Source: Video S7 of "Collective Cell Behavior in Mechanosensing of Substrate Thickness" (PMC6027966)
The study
The authors grow MG63 human osteosarcoma cells, singly or as colonies, on soft (about 1 kPa) fibronectin-coated polyacrylamide hydrogels bonded to glass. They vary gel thickness (thin about 20 µm, thick about 200 µm) and use time-lapse microscopy to examine cell and colony shape, behaviour and gel deformation.

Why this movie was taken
It belongs to the time-lapse description of colony behaviour and shows a field with many colonies lying close to one another. Single panel, phase contrast, greyscale; no fluorescent marker is shown. The text links this movie to thick, soft gels, but its own legend does not state the thickness. No drug treatment is mentioned. Scale bar 100 µm. No clock is printed; the general methods give a 10× objective, one image every 18 min and recording from 2 days after plating, but whether this movie used those settings is not stated. Many frames in the file are repeats.

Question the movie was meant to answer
How do the edges, shapes and positions of neighbouring colonies behave over time, and do nearby colonies influence one another?

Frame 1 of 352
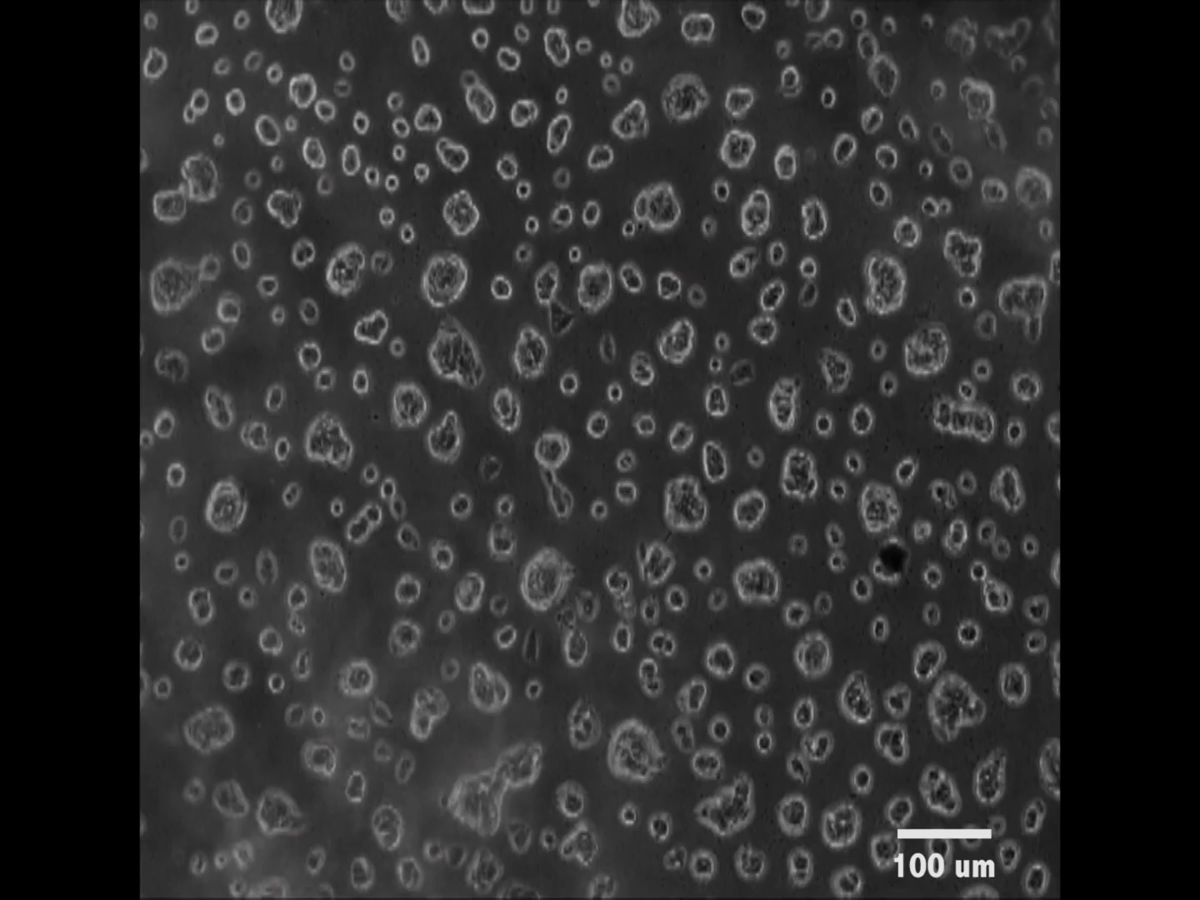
MG63 osteosarcoma cells sit here on a fibronectin-coated gel of about 1 kPa, which they grip through integrins and pull on with actomyosin. A gel this soft yields under that pull, so adhesions usually mature poorly and cells tend to round up. Cells also adhere to one another, and when cohesion and cortical tension outweigh grip on the matrix, groups compact into mounds. Traction also strains the gel around each group. In a thick gel the glass constrains that strain less, so it can reach further, perhaps far enough for neighbours to feel. The movie tests whether colony edges and positions reveal such an influence, or whether colonies meet only by contact.

At the start the population is mostly rounded and poorly spread: single cells and small clusters, some 15–30 µm across, lie among compact colonies of up to about 60 µm, and their bright phase halos and smooth outlines suggest tall bodies with edges under tension. A few cells do spread, including a thin triangular cell touching a small cluster and an elongated one trailing from a round colony. Some groups are lobed or joined by a neck, as in the large pair near the lower edge, which could be merging or separating. One frame cannot show direction, or any mechanical coupling across the gaps.

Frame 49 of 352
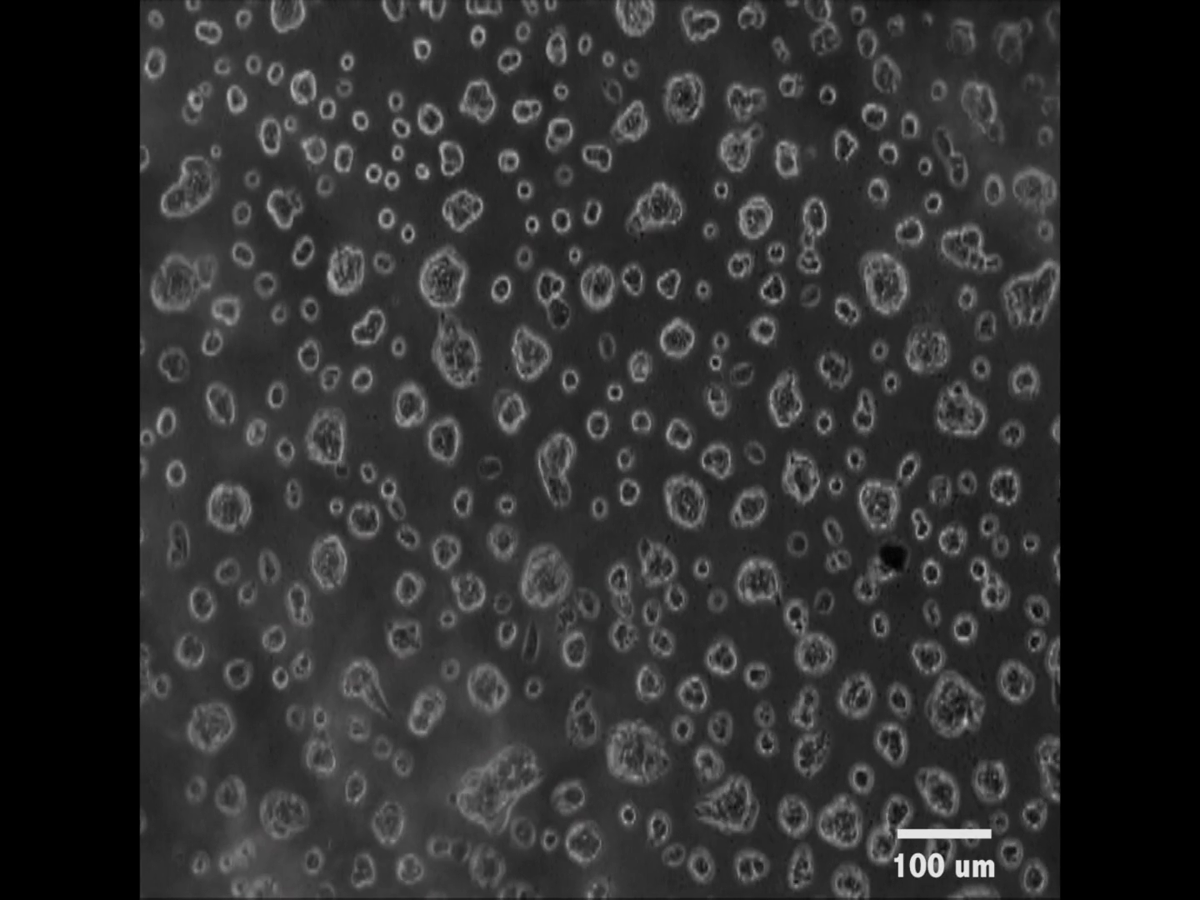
Colonies are coalescing where they already touch, and each merged group then pulls itself rounder. This is what cohesion and cortical tension would produce when they outweigh grip on a soft gel. The two touching colonies near the upper left have fused into one bean-shaped mass. On the right, a row of cells takes in a small neighbour above it and shortens into a compact mound. The large necked pair near the lower edge has lost most of its waist, so it is merging, not separating. The elongated cell beside the central round colony is drawn in, leaving a comma-shaped group.

Edges also stay active: a colony at lower left gains a long tapered process early and keeps it, probably by joining the spindle-shaped cell beside it. The thin triangular cell has retracted and rounded up.

Most separated groups barely move, even with gaps of only a cell or two. So far contact, or near contact through protrusions, explains the mergers; attraction through the gel is not evident.

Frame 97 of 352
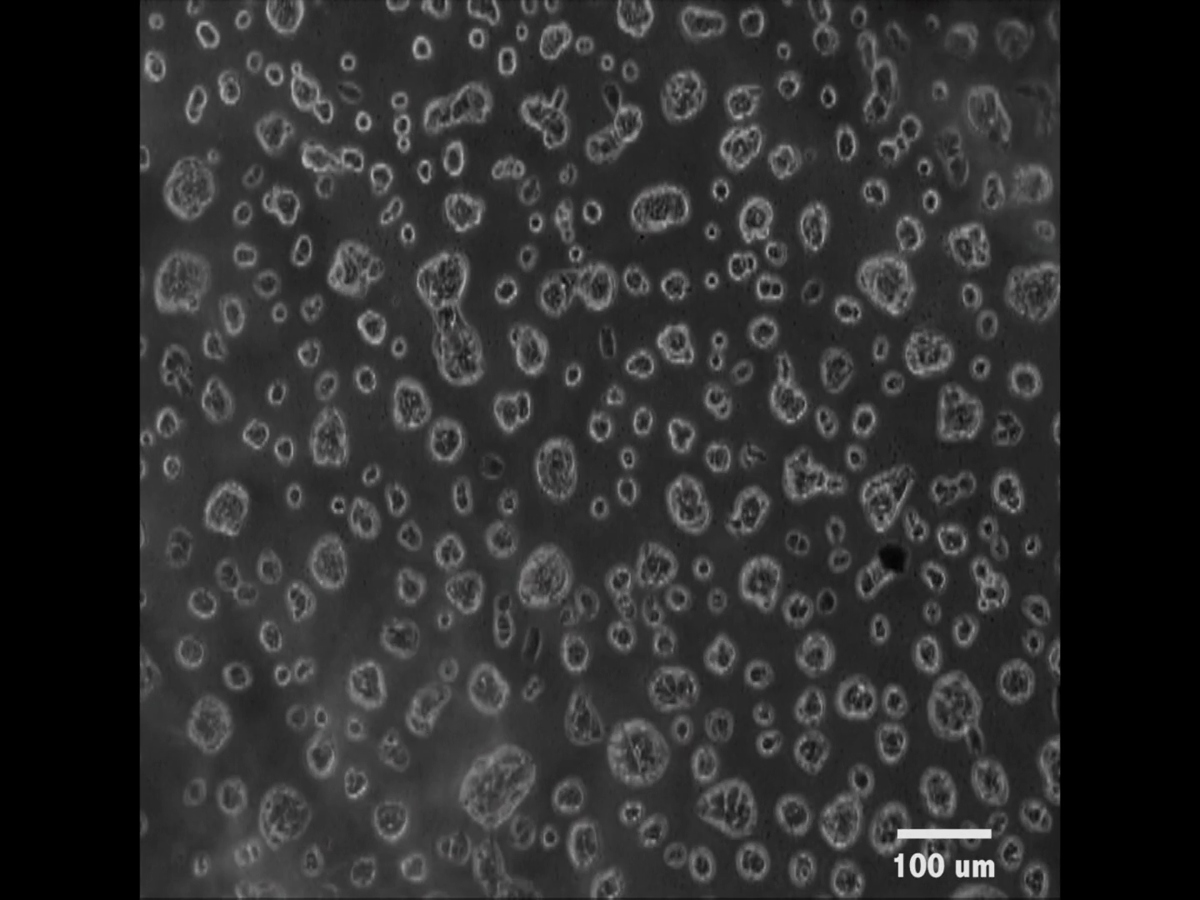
Colonies are now joining across short gaps by cell bridges, while groups that merged earlier finish rounding up. Left of centre, the lower colony's pointed tip, already at its neighbour's edge, becomes a broader neck with taut, concave sides. The two bodies have hardly moved closer, so cells probably enter the bridge and build adhesion before contraction can pull the masses together. To their right, a cluster absorbs a small cell, links to a round colony by a thin strand, then abuts it.

Rounding follows the same course as before: the bean-shaped mass is nearly circular, and the comma-shaped and large necked groups are smooth ovals. The lower-left colony did not keep its tapered process; it has pulled it in and become compact.

Protrusions pointing at neighbours could reflect gel strain, but in so crowded a field chance encounters would also produce them. Many close pairs remain separate, so physical contact still best explains the mergers.

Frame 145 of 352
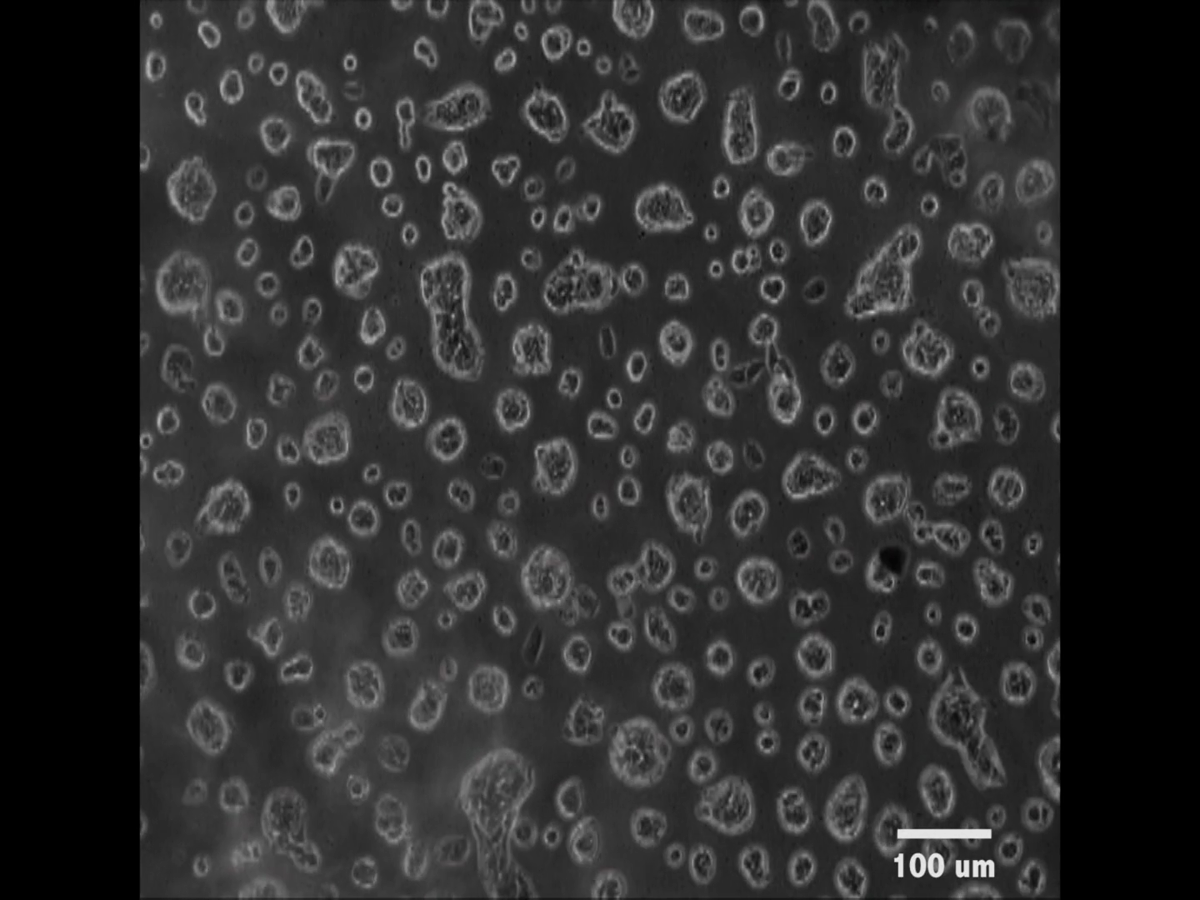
Bridging now drives coalescence, and cells fill each bridge before the joined masses shorten. Left of centre, the neck between the two colonies has become a column almost as wide as they are, yet their far ends stay about as far apart. That supports the earlier idea: cells probably move into the neck and add adhesions while grip at both ends resists contraction. At lower right, a colony's tail reaches its neighbour early, then thickens until the neighbour loses its round outline and forms the end of a wedge. The large colony near the lower edge likewise broadens its link into a sheet of elongated cells. Compact contacts consolidate sooner: the central abutting pair is now one oblong mass.

Colonies also deform toward neighbours. One at right becomes triangular as it takes in small groups on opposite sides, so its pull is not one-way. Gel strain could guide such reaching, but many close pairs remain separate, so chance protrusive contact remains sufficient.

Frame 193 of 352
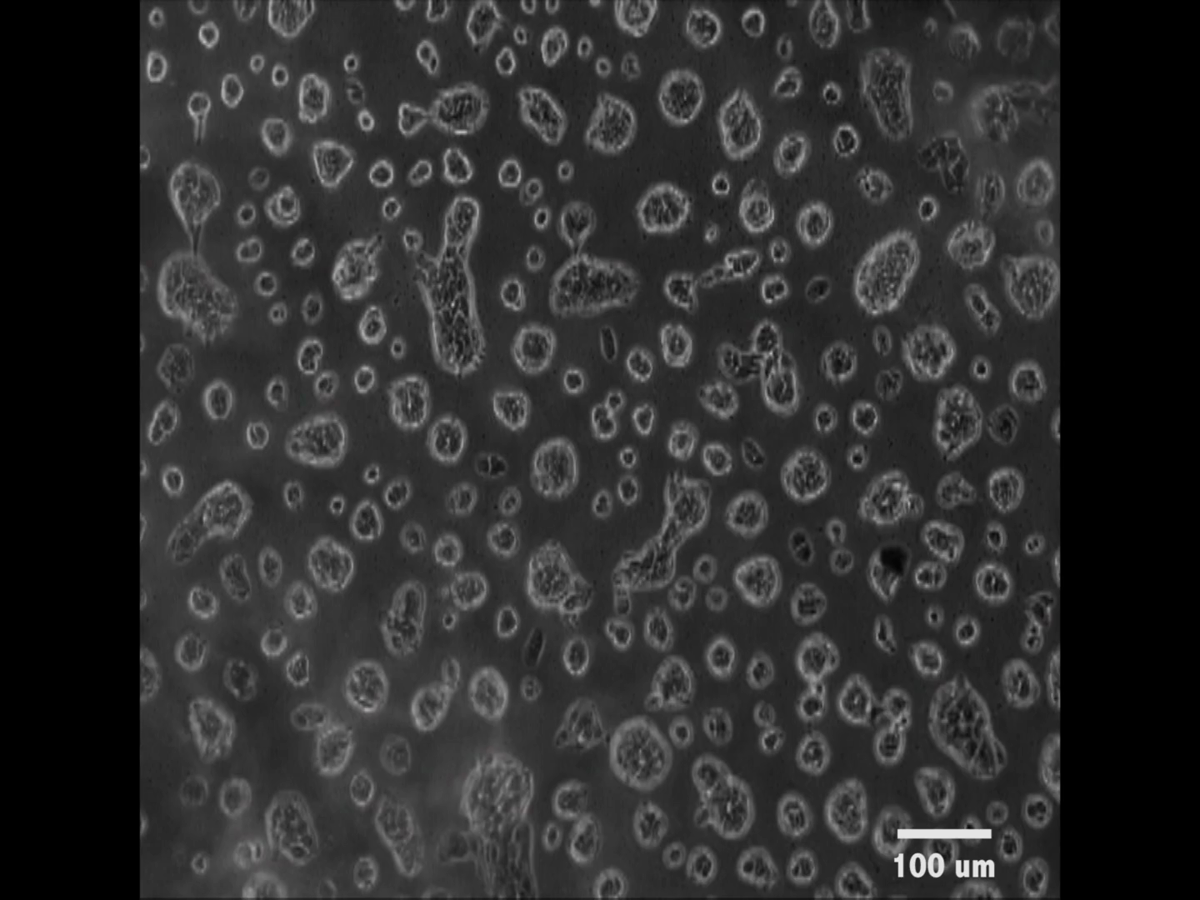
Coalescence continues by reaching, bridging and then rounding, and one merger now shows the steps in order. The small colony above the column left of centre extends protrusions both up toward a lone cell and down toward the column. The upper one withdraws, while the lower one touches as a thin strand and widens into a neck. The column's far end stays put, as expected if cells fill the bridge while grip resists shortening. Adhesion to a partner probably stabilises whichever protrusion makes contact.

Cells also proliferate on this gel: just left of centre, a flat isolated cell rounds up, splits and flattens again as two adjoining daughters. Division can therefore enlarge groups as well as merging can.

Below centre, a tailed colony links to its lower neighbour, forming an S-shaped mass. That neighbour's own tail seems to meet a small group and then parts from it, so contact does not always lead to fusion. The central oblong mass engulfs the round colony beside it and smooths, then gains a strand to a newly gathered cluster above. A far-left colony becomes a teardrop, its tail reaching the colony below.

Earlier mergers relax: the triangular colony and the lower-right wedge become ovals. Tails aimed across gaps before contact keep guidance by gel strain plausible, but the withdrawn protrusion and many unjoined neighbours fit exploratory reaching too.

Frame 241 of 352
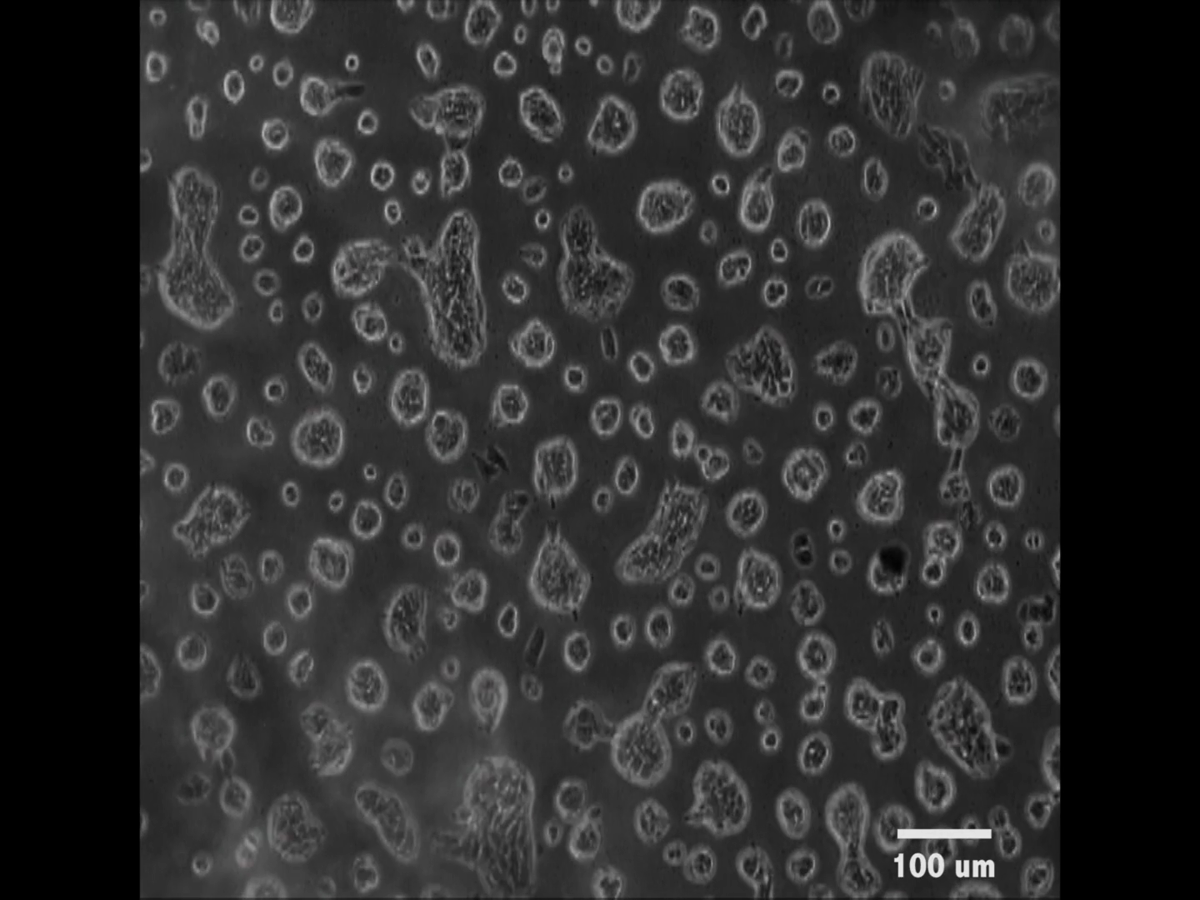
Coalescence now links colonies into chains, whose taut connections probably carry actomyosin tension between the groups. On the right, a colony with two pointed corners joins the large oval above it by thin strands, while the colony below sends a tail down to a small cluster; the two middle colonies then meet tip to tip. The oval's facing edge caves in between drawn-out corners, yet all three larger bodies stay almost in place, so grip on the gel probably still balances the pull.

Older links mature: the far-left tail and the strand above the central oblong mass become broad necks. The S-shaped mass fills its bend, and a three-lobed cluster closes into a triangle. The column left of centre now shortens and widens modestly, fitting contraction after filling, while a new bridge joins it to its left neighbour.

Below centre, two colonies point protrusions at each other across a gap, which could mean gel-borne guidance. Still, one of the pointed corners on the right found no partner, so exploration remains an alternative.

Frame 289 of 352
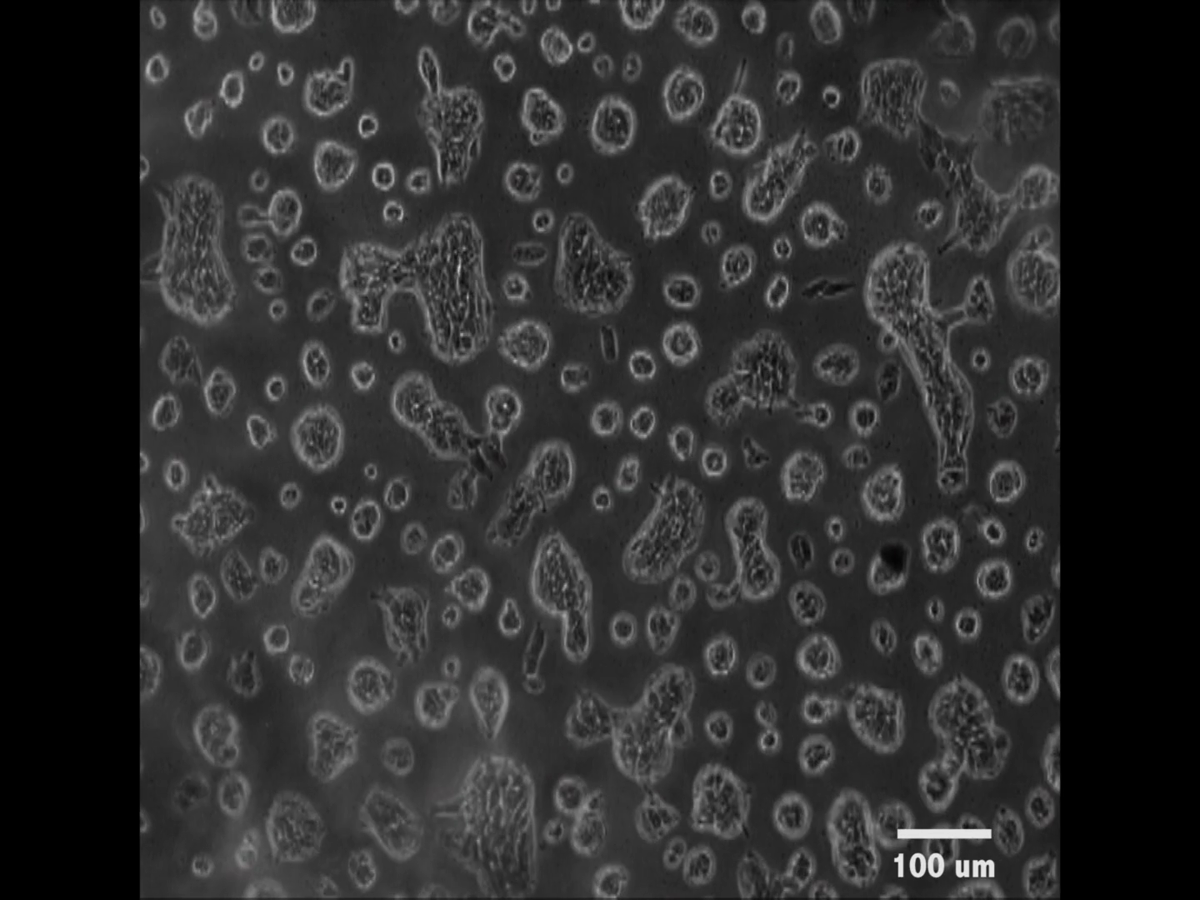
Coalescence now turns thin links into broad tissue that probably carries load. On the right, cells fill the strands of the chain until three colonies form one continuous column, and the tail below thickens onto its small cluster. The column hardly shortens, so adhesion at both ends probably still resists actomyosin pull. The pointed corner that had found no partner persists, lengthens and bridges to a cell group beside it, so a protrusion can explore for a long time before contact.

Single cells can act as the bridge. Just left of centre, the two daughters of the earlier division, now thin and flat, lie side by side; each reaches a different colony, joins it and so connects the two into a V, while those on its left arm fuse with each other.

Below centre, the two colonies pointing at each other seem to touch or nearly touch, then part. By then the upper one has joined a cluster to its left and the lower one has reached a small group below, so pull from these new partners may have drawn them away. Facing protrusions therefore do not guarantee fusion, which weakens, without excluding, guidance through the gel.

Left of centre, the new bridge broadens into an arch. Older mergers relax: the far-left neck widens until that mass is nearly straight-sided, and the central oblong mass smooths.

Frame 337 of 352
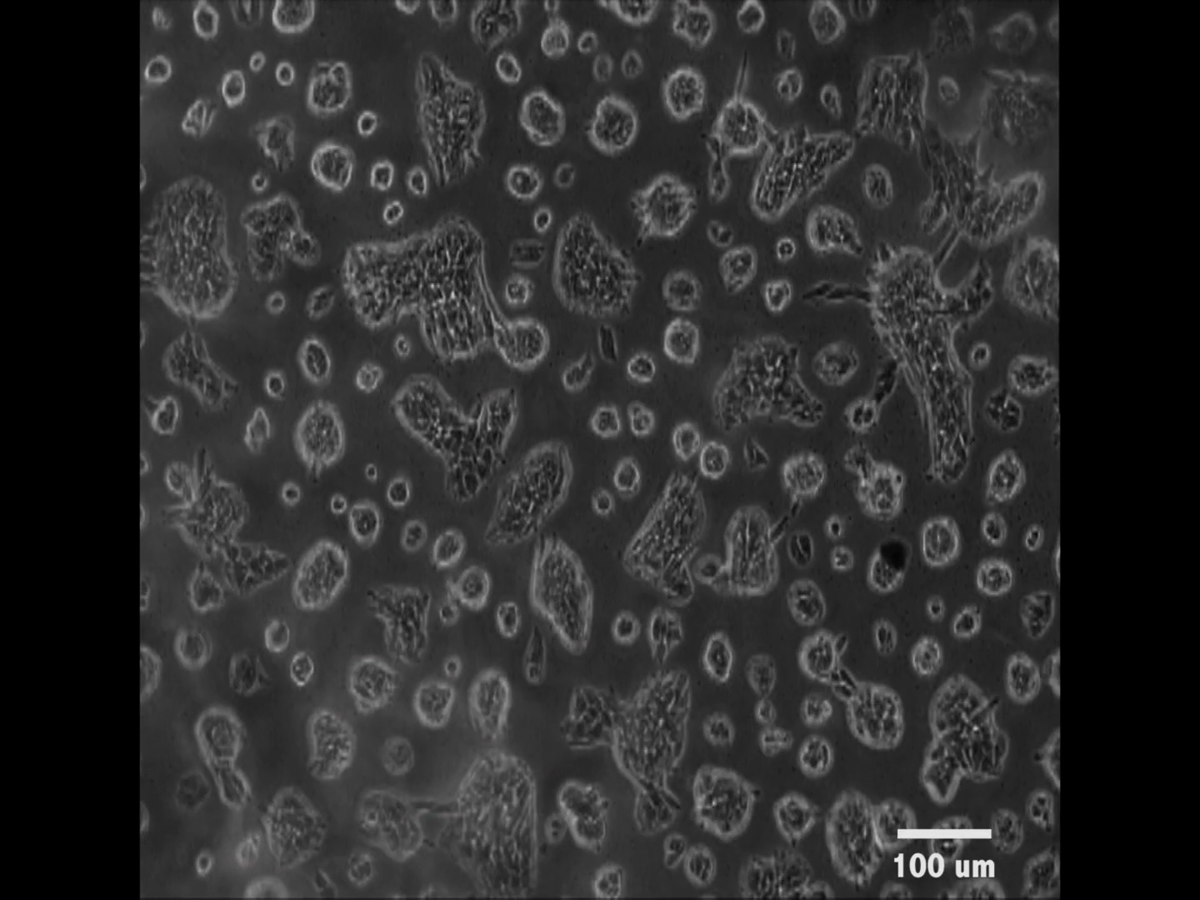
Coalescence continues, but the largest masses now spread as they fill instead of simply rounding up. On the right, the column widens, its bright halo fades and short protrusions appear around its upper body while its ends stay nearly in place, suggesting flatter cells with a firmer grip. Larger groups probably pool enough traction, or deposit enough matrix, to spread better, which weakens my earlier emphasis on cohesion and tension dominating. In models of cohesive cell layers, traction overtakes contractility above a critical size, so small groups retract and large ones spread (PMC8786814). The column's side link fills into a broad arm, and a spindle-shaped cell attaches to its head.

Bridging also reaches larger bodies: the cluster above the column already pointed a tip at it, and that tip extends into a lasting strand. Left of centre, the arch fills in, then a drawn-out corner joins the round colony beside it. The V built by the two flat daughter cells takes in a small cluster at its base and becomes a sheet of distinct, flat cells. Near the lower edge, protrusions span the gap to a neighbour they had been facing.

Below centre, the pair that had parted renews its approach: the lower colony's spikes now reach, or nearly reach, the upper mass. Such pointing before contact fits gel-borne guidance, yet many small round colonies remain separate, so exploratory contact is still sufficient.

